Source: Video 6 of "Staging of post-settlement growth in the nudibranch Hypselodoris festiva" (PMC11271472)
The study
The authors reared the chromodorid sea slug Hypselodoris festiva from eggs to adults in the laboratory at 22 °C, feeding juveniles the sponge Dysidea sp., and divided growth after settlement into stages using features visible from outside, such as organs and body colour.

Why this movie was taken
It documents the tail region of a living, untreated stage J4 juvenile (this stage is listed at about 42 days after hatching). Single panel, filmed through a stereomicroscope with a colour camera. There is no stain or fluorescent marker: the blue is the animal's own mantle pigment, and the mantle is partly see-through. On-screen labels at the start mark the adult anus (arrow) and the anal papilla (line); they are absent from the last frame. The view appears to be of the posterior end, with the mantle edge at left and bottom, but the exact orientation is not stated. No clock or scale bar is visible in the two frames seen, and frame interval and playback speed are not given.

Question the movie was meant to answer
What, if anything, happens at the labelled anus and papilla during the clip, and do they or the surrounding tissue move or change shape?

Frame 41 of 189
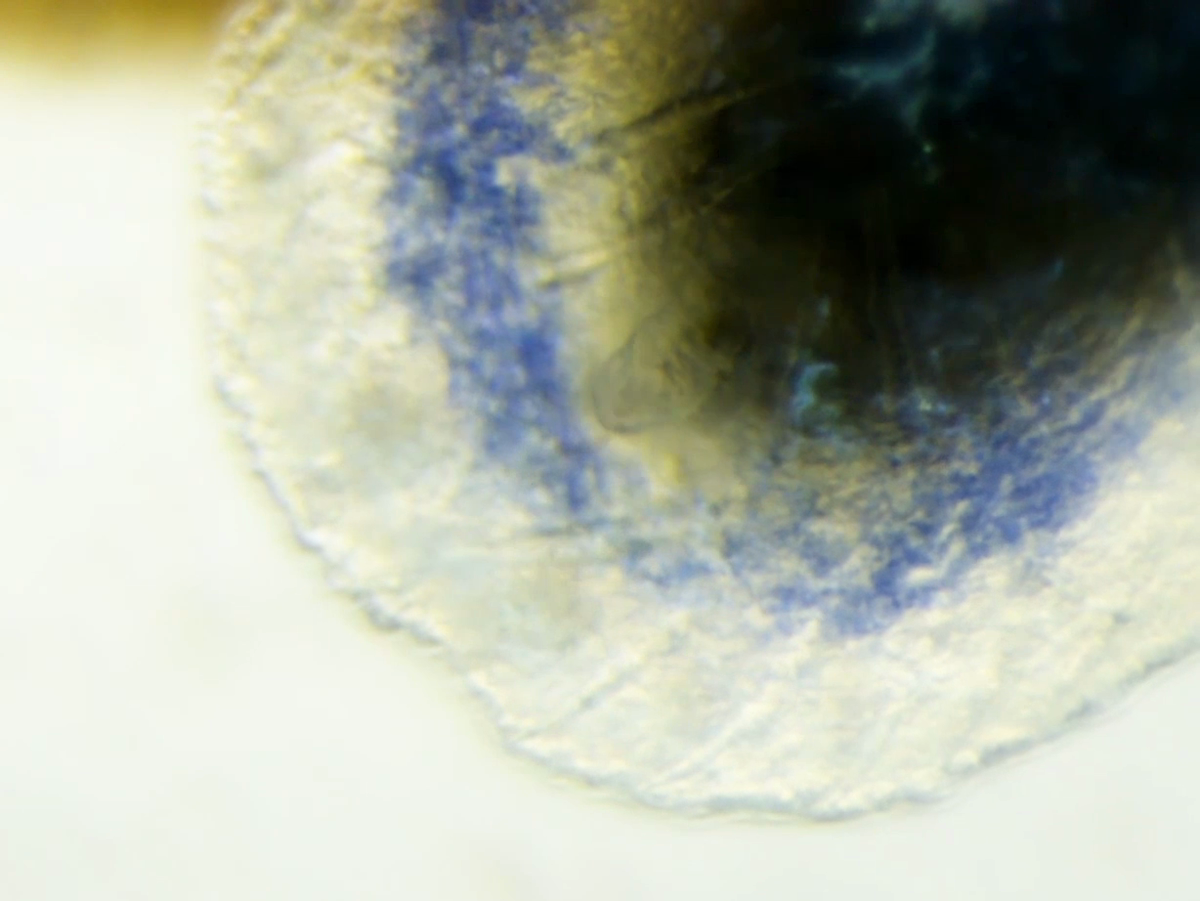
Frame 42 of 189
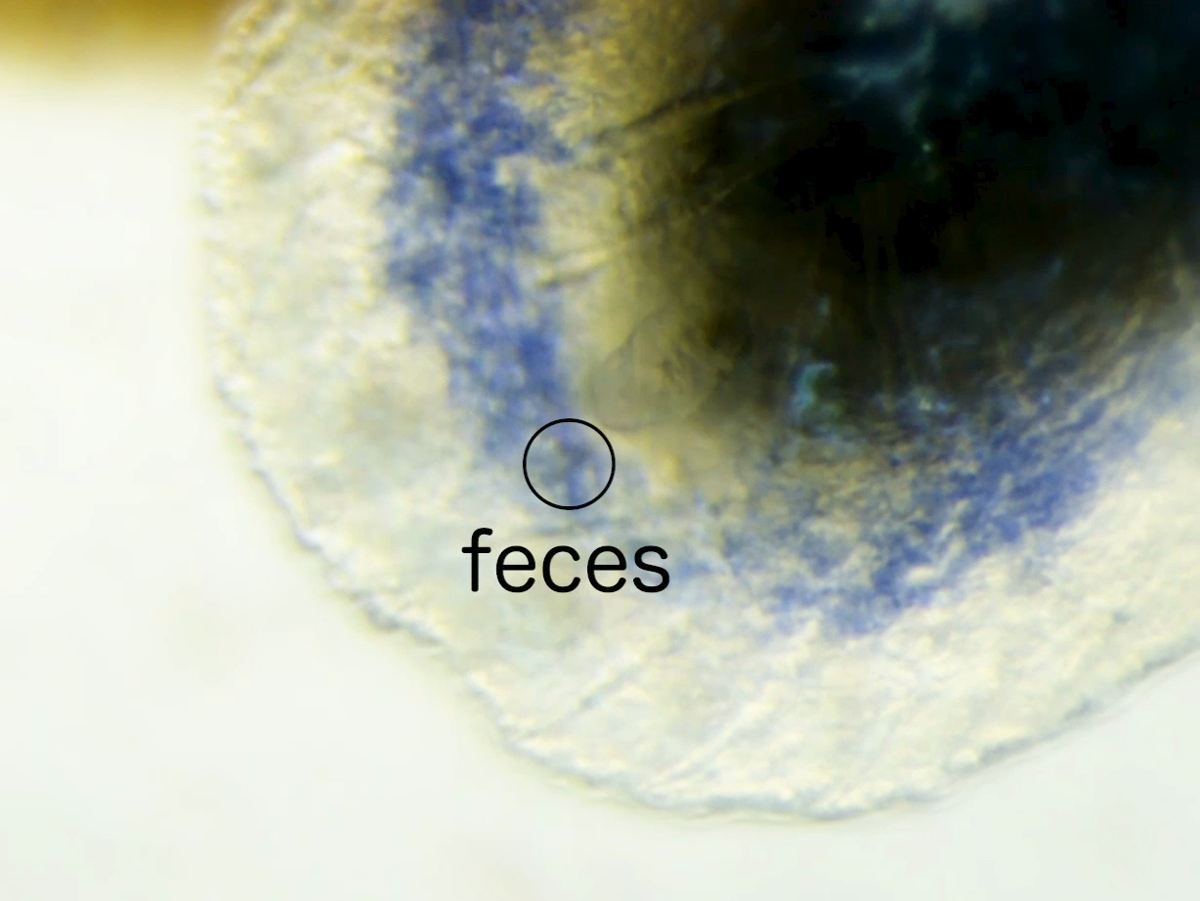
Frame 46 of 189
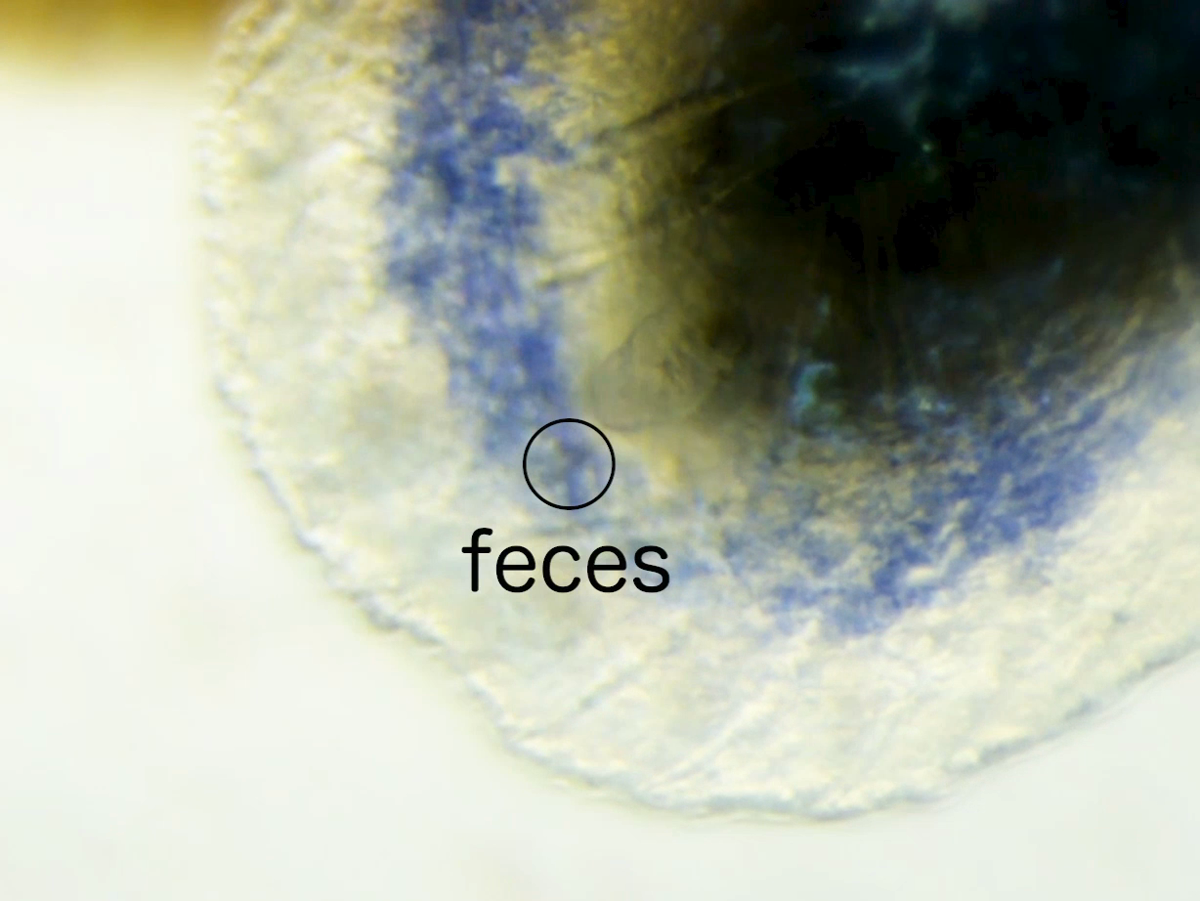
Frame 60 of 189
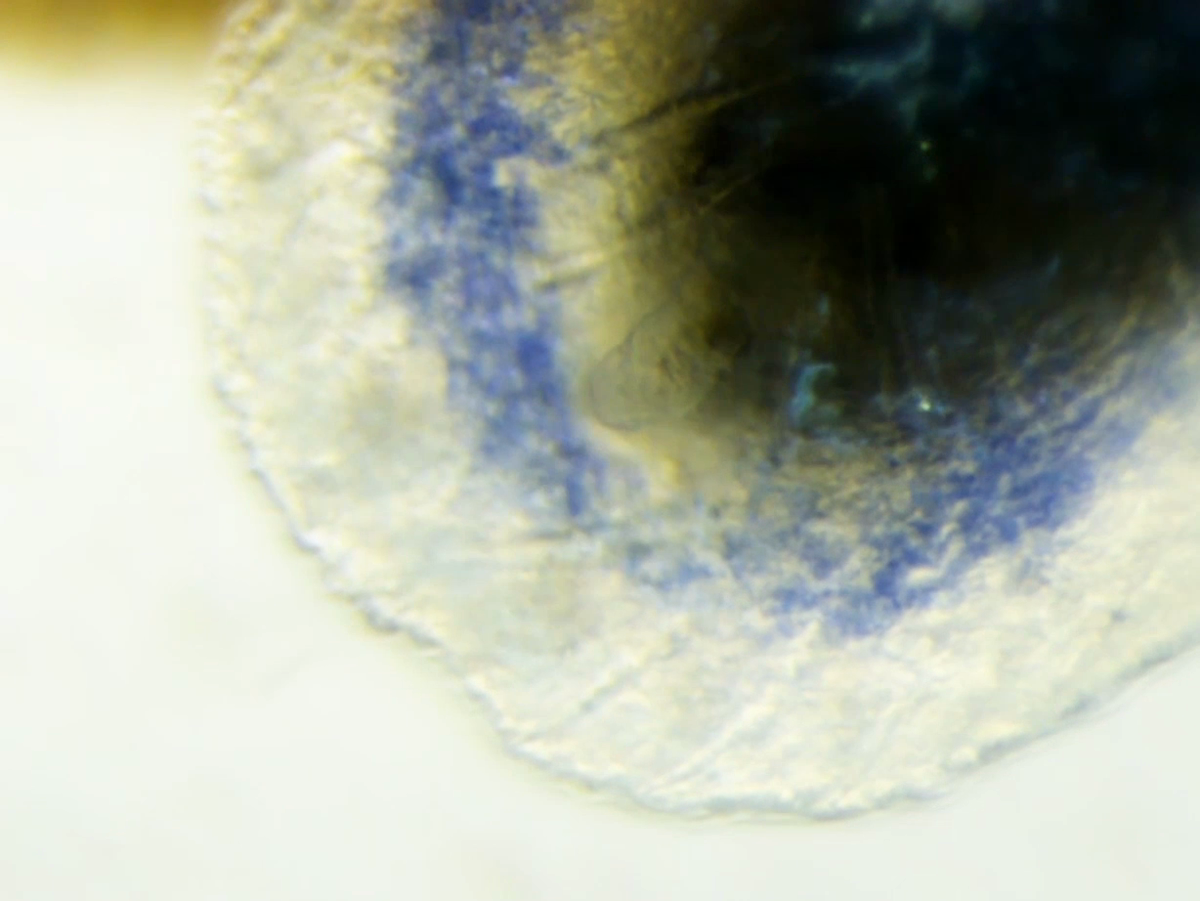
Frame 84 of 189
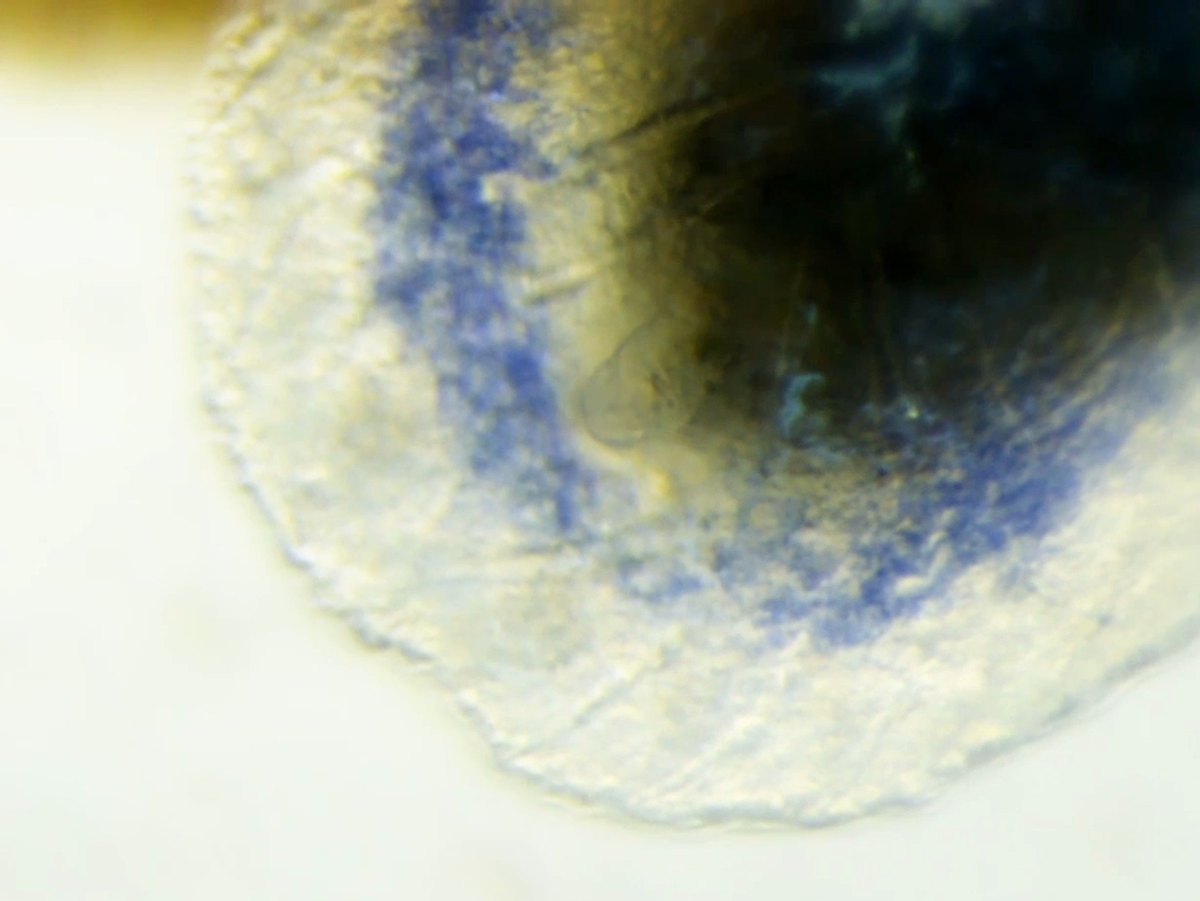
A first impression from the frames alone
Three evenly spaced expulsions suggest a rhythmic end of the gut in a juvenile nudibranch. Seen: waste passes the same point outside the animal at about 60, 118 and 177, giving intervals of 58 and 59 frames. Both intervals lie after the held picture (42-59), so the label pause does not distort them. Waste-free time at the tip also repeats: the second load becomes visible around 90 and the third around 143, the latter about 30 frames after the preceding exit. Inference: a gut rhythm, or a steady supply that triggers release at a set filling, would both give this regularity. The background mentions no rhythm. There are only two intervals and no clock.

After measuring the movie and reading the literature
Young sea slug voids three times, evenly spaced
In one short clip of one young sea slug, waste leaves the newly formed anus three times at two nearly equal intervals, but with no clock and no second clip this cannot show that the gut keeps a rhythm.

What cannot be shown comes first: whether the gut keeps a rhythm. That needs many clocked cycles; this clip offers two intervals in one animal, and none of the three other movies opened repeats it.

What is seen is three expulsions from the adult anus of a J4 juvenile. Pellets cross the water at about 60, 117 and 174 onward, and a kymograph gives intervals of 56-59 and 57-59 frames at fixed distances. For releases 2 and 3, material is seen at the papilla tip just before it leaves, 59-60 frames apart. Release 1 begins at 41-42 but is broken by a held picture (43-59), so the first interval cannot be measured cleanly at the anus: 71 raw frames, about 53-54 without the hold, with live frames possibly lost.

Each release follows a wait. A load is already inside at 23-38; loads 2 and 3 appear at about 90-96 and 140-143. The third waits longer than the second and its pellet is about three times darker than the first. That argues weakly against release at a fixed filling, since focus changes too and automatic darkness traces did not time load entry independently.

The frame clock is uncertain. Near-duplicates number two in the first interval and eight in the second; unique frames alone give 56 and 51. Doubled steps suggest late frames rather than padding, but that test was mixed. There is no loop.

The tail also drifts in stop-go fashion and is slow around releases 2 and 3 (0.41 against 0.98 px/frame; 1 of 60 shifts as slow). This was noticed before it was tested and rests on two events.

In Video 4 a J2 juvenile voids once in 753 frames, with the mantle rolled, through a different anus. Video 5 shows peristalsis but gave no usable period. Video 7 shows no feces in the frames viewed.

The paper reports excretion, in its text and legend, but I found no count, interval or frame rate; Fig. 6A shows the papilla only. Clocked defecation cycles are known in fly larvae and nematodes. Only the count and spacing in one nudibranch are left as new.

I judge a fill-and-empty terminal gut with two similar intervals most likely (about 60%), a periodic gut pattern possible (about 22%), gating by body movement about 12%. The cause is untested in every case.

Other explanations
(1) Periodic gut motor pattern: about 22%. For: two intervals agree within about 3 frames in water. Against: 2 intervals only; 56 vs 51 if unique frames are counted; first interval not cleanly measurable at the anus; intestine hidden; 0 of 3 other movies repeat it.
(2) Release gated by body movement (voiding when the animal pauses): about 12%. For: releases 2 and 3 fall in slow phases. Against: 2 events, post hoc, broad phases; release 1 contains the hold. The sponge at upper left shifts up to 18 px against about 100 for tissue, so this is not stage drift alone, but what moves the tail is not known.
(3) Editing makes the intervals look equal: about 5%. For: uneven duplicates, held picture, unknown playback speed. Against: no loop, pellets differ, tissue advances throughout. This would not remove the events.
(4) Drifting debris instead of waste: about 1%. Against: releases 2 and 3 are followed from the papilla tip, and the authors label the first as feces.

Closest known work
Nearest opened: PMC4244571 (passages): Drosophila larvae void about every 38 s by hindgut then sphincter contraction driven by motor neurons. Same: repeated discrete release through an anus. Differs: insect, clocked, many cycles, mechanism tested.
PMC2409367 (passages): C. elegans voids every 45-50 s under an intestinal oscillator. Same: regular release; differs: nematode, tight and long-recorded.
PMC9727288 (passages): nudibranch Melibe; stomach distension and feeding; defecation only mentioned. Same: sea slug gut; differs: no egestion timing.
PMC11489725 (abstract only): anus and pylorus control in sea urchin larvae; neural control of opening, not a mollusc.
PMC11271472 (source): excretion reported, not timed.
Left as new: only a count and spacing for three expulsions in one juvenile nudibranch. Searches gave no timed nudibranch case, but older and closed literature was not reachable.

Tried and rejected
Darkest-pixel detection over the water: swamped by the moving rim after frame 68. Whole-area phase correlation: underestimated drift; replaced by five patch tracks. Automatic rim-edge position: threshold jumps, not used. Percentile darkness in the papilla: mid region has minima at 112 and 168, but the tip region shows no clear cycle and all drift with focus, so it does not independently time load entry. Sub-frame centroids near the rim: contaminated. Duplicate-step clock test: mixed. Video 5 period: unusable, spectrum dominated by slow motion and about two of three frames near-duplicate. Loop: rejected.

